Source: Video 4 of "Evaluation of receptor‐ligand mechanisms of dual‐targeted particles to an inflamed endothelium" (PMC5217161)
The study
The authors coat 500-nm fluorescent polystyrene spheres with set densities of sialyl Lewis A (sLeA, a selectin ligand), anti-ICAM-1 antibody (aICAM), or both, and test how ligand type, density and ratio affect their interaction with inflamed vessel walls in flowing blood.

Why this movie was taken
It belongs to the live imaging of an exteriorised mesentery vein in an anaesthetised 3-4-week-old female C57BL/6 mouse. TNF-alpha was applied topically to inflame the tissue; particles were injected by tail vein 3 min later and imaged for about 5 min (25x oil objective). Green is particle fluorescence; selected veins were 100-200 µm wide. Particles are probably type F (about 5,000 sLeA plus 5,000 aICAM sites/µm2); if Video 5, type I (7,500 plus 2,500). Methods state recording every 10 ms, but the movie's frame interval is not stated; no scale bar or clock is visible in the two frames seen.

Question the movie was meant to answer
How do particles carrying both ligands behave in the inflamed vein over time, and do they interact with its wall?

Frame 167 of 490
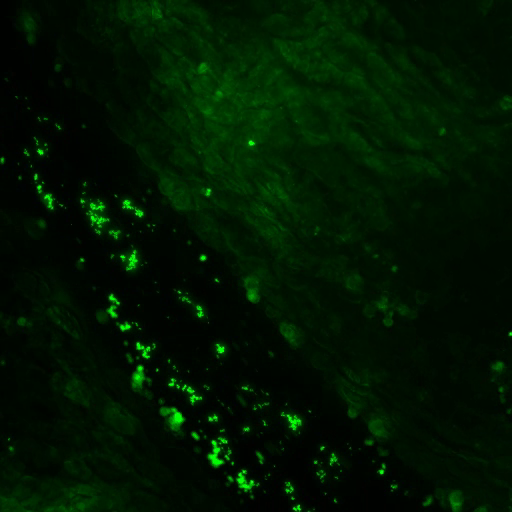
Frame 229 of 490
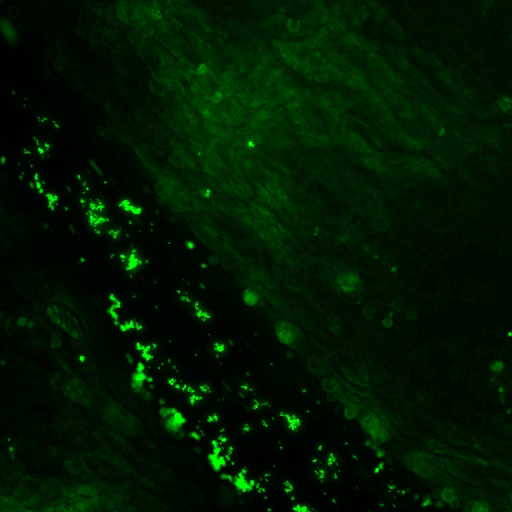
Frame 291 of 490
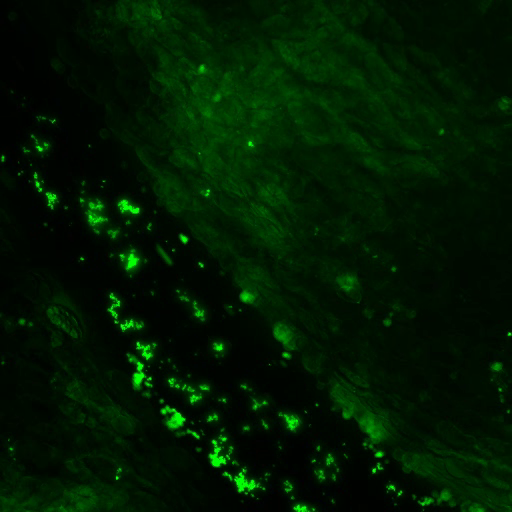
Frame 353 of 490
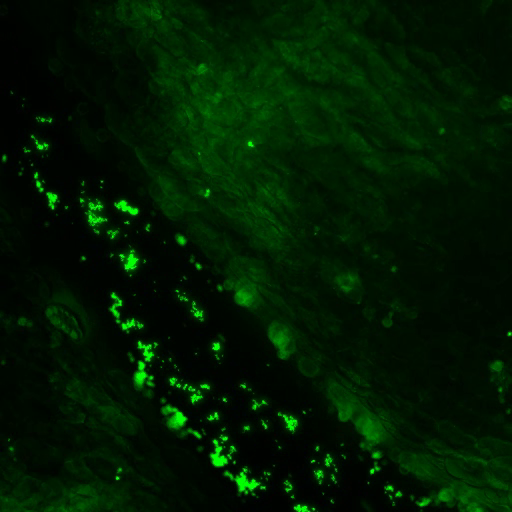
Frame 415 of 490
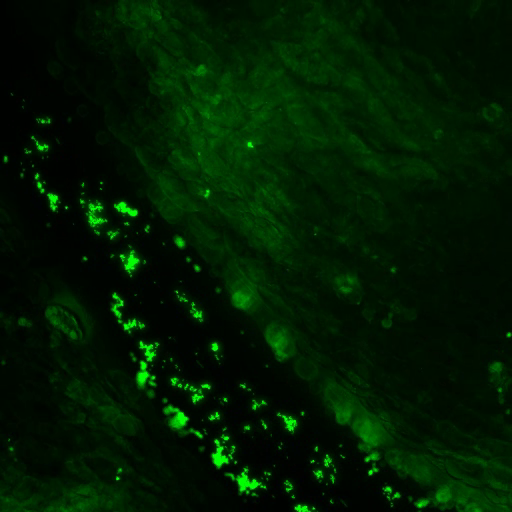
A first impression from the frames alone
A train of aligned compact bodies slips along the wall together, then nearly stops. Seen: a larger compact spot and one or more smaller spots on its upstream side move along the vessel axis in the same direction, roughly keeping their order and spacing. Most travel falls around frames 208-240; afterwards they creep and almost stop. From about frame 364 they form a line parallel to the flow. Notes 7-9 describe the slip but not the linked, in-line geometry. Inference: independent slipping aggregates should separate or move at different times, whereas a shared stop-go history suggests a mechanical link. Candidates are a von Willebrand factor or platelet string, a membrane tether drawn from a rolling leukocyte, or one unlabelled cell carrying several particles. Known: activated endothelium can release von Willebrand factor strings, and rolling neutrophils pull long tethers. Wall drift accounts for some of the late movement only.

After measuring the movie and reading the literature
Neighbouring particle clumps slip mostly independently
Two bright particle clumps on an inflamed vein wall slide downstream and come to rest near each other, but in all 5 of the leading clump's jumps the other did not jump with it and their spacing varied more than twofold, so a physical tie between them is not shown.

The tests that could prove a link, labelled von Willebrand factor, platelets or neutrophils with blockade, cannot be run on this one-colour movie. What can be tested is whether the bodies behave as if tied, and for this one pair they mostly do not.

The slip is real. Tissue shifts about a pixel while the leading body A and the upstream body B each travel 19 px between frames 167 and 240 against static beads. After frame 300 neither progresses by more than about a pixel; what remains is mainly the wall moving sideways beneath both.

The shared history is not there. A parks by about frame 120 while B waits far upstream; B then slides 22 px while A stays put. In 5 of 5 A jumps B moved 0.4 px or less, and in 13 of 13 B jumps A moved 0.4 px or less. The gap ranges from 53 to 19 px and becomes constant only because both have stopped. The middle body of the final row arrives from B's side around frames 328-350, so the row was assembled piecemeal.

Some measurements lean the other way. A and B stop within 3 frames of each other, which 4-14% of pairs do, depending on the comparison set. Their five-frame correlation over 167-240 is 0.45; 16% of 159 slipping pairs match it. Over 167-208 the single-frame correlation is 0.41. B was faster in the 6 frames after 2 of 3 A jumps. A shared push, or a soft link with delay, would fit these, so they lower my confidence; an artificial tied pair scores 0.97.

The best explanation is ordinary: separate clumps roll or slip and then arrest, lined up by the flow. In sharper focus at frames 246-252 B is about two dots and A a packed cluster. Rolling followed by firm capture is what the source paper reports and plots, though without individual tracks. The cause of A's jumps is untested: broken bonds, passing bodies (frames 207-216) or tether breaks like those of rolling neutrophils.

A rigid carrier is excluded by the changing gap. A soft, late link is not; I give it 6%. Elsewhere, close slipping pairs occur in only two of five movies: none of 3 in Video 2 and 7 of 54 in Video 3 move in strong correlation. The Video 3 pairs were not checked by eye and remain unresolved. The claim covers this pair only. File naming points to Video 5, particle I. Score low.

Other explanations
1. Compliant or late-formed link (von Willebrand factor, platelet string, membrane tether): about 6%. For: near-coincident stops, in-line shape, B faster after 2 of 3 A jumps. Against: no same-frame response in 5 of 5 jumps; B stops before A and A then moves on 5 px; lagged correlations over f167-240 never exceed 0.31; gap was 52.6 px earlier, so a maximum-length link would have to have formed after about f125. No filament seen, but none is labelled.
2. One unlabelled cell rigidly carrying all spots: <1%. Gap varies 19-53 px and the bodies arrive separately.
3. Shared external push or local flow change at about f208-238: about 11%. For: bright bodies pass at f207-216 and a faint neighbour leaves at about f213-214; it would explain the close stops and modest correlation. Against: B does not step at A's jumps. Local blood flow was not measured.
4. Drift, focus or stage artefact producing the main slip: about 2%. Tissue moved about 1 px, no duplicate frames, 19 px against static beads. Drift or reference jitter does explain the late shared motion (f300-490 single-frame r=0.54 with no net travel).

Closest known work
Nearest: PMC5217161 (source, opened): the same system, rolling then firm arrest of dual-ligand particles; it covers the supported reading. What is left is only a per-pair trajectory description of that behaviour; no new biology.
PMC4928115 (Marki 2016, opened at passages): rolling neutrophils have 2-30 um load-bearing rear tethers, and tether break gives a forward microjump. Similar: A's jumps. Differs: labelled neutrophils on P-selectin in a chamber; no tether visible here.
PMC10144907 (opened at passages): particles in inflamed mouse mesentery disturb neutrophils by near-wall collision and phagocytosis; notes sLeA can bind mouse platelets. Similar: possible unlabelled partners. Differs: no linked rows in the passages read.
PMC5558267, PMC8652131 (search openings only): VWF strings catch platelets; not particle trains.

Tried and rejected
First population null and stop histogram were contaminated by early field shift and an unfilled reference patch; redone with field-median drift from f120. Before f128 the patch reference gives common jumps to both bodies (f122-123: A -0.8/+1.7, B -1.5/+1.6) that vanish with the median reference: reference jitter, not linkage. A's growth (summed signal 2067 at f112 to 10,966 at f488) mixes capture, focus and saturation; no claim. My earlier use of f329-331 to call B a bead cluster was weakened because a newcomer had reached B by f328; replaced by f246-252. Not run: labelled VWF, platelet or Ly6G imaging and blockade (not possible here); local blood-flow measurement; by-eye check of the 7 Video 3 pairs.

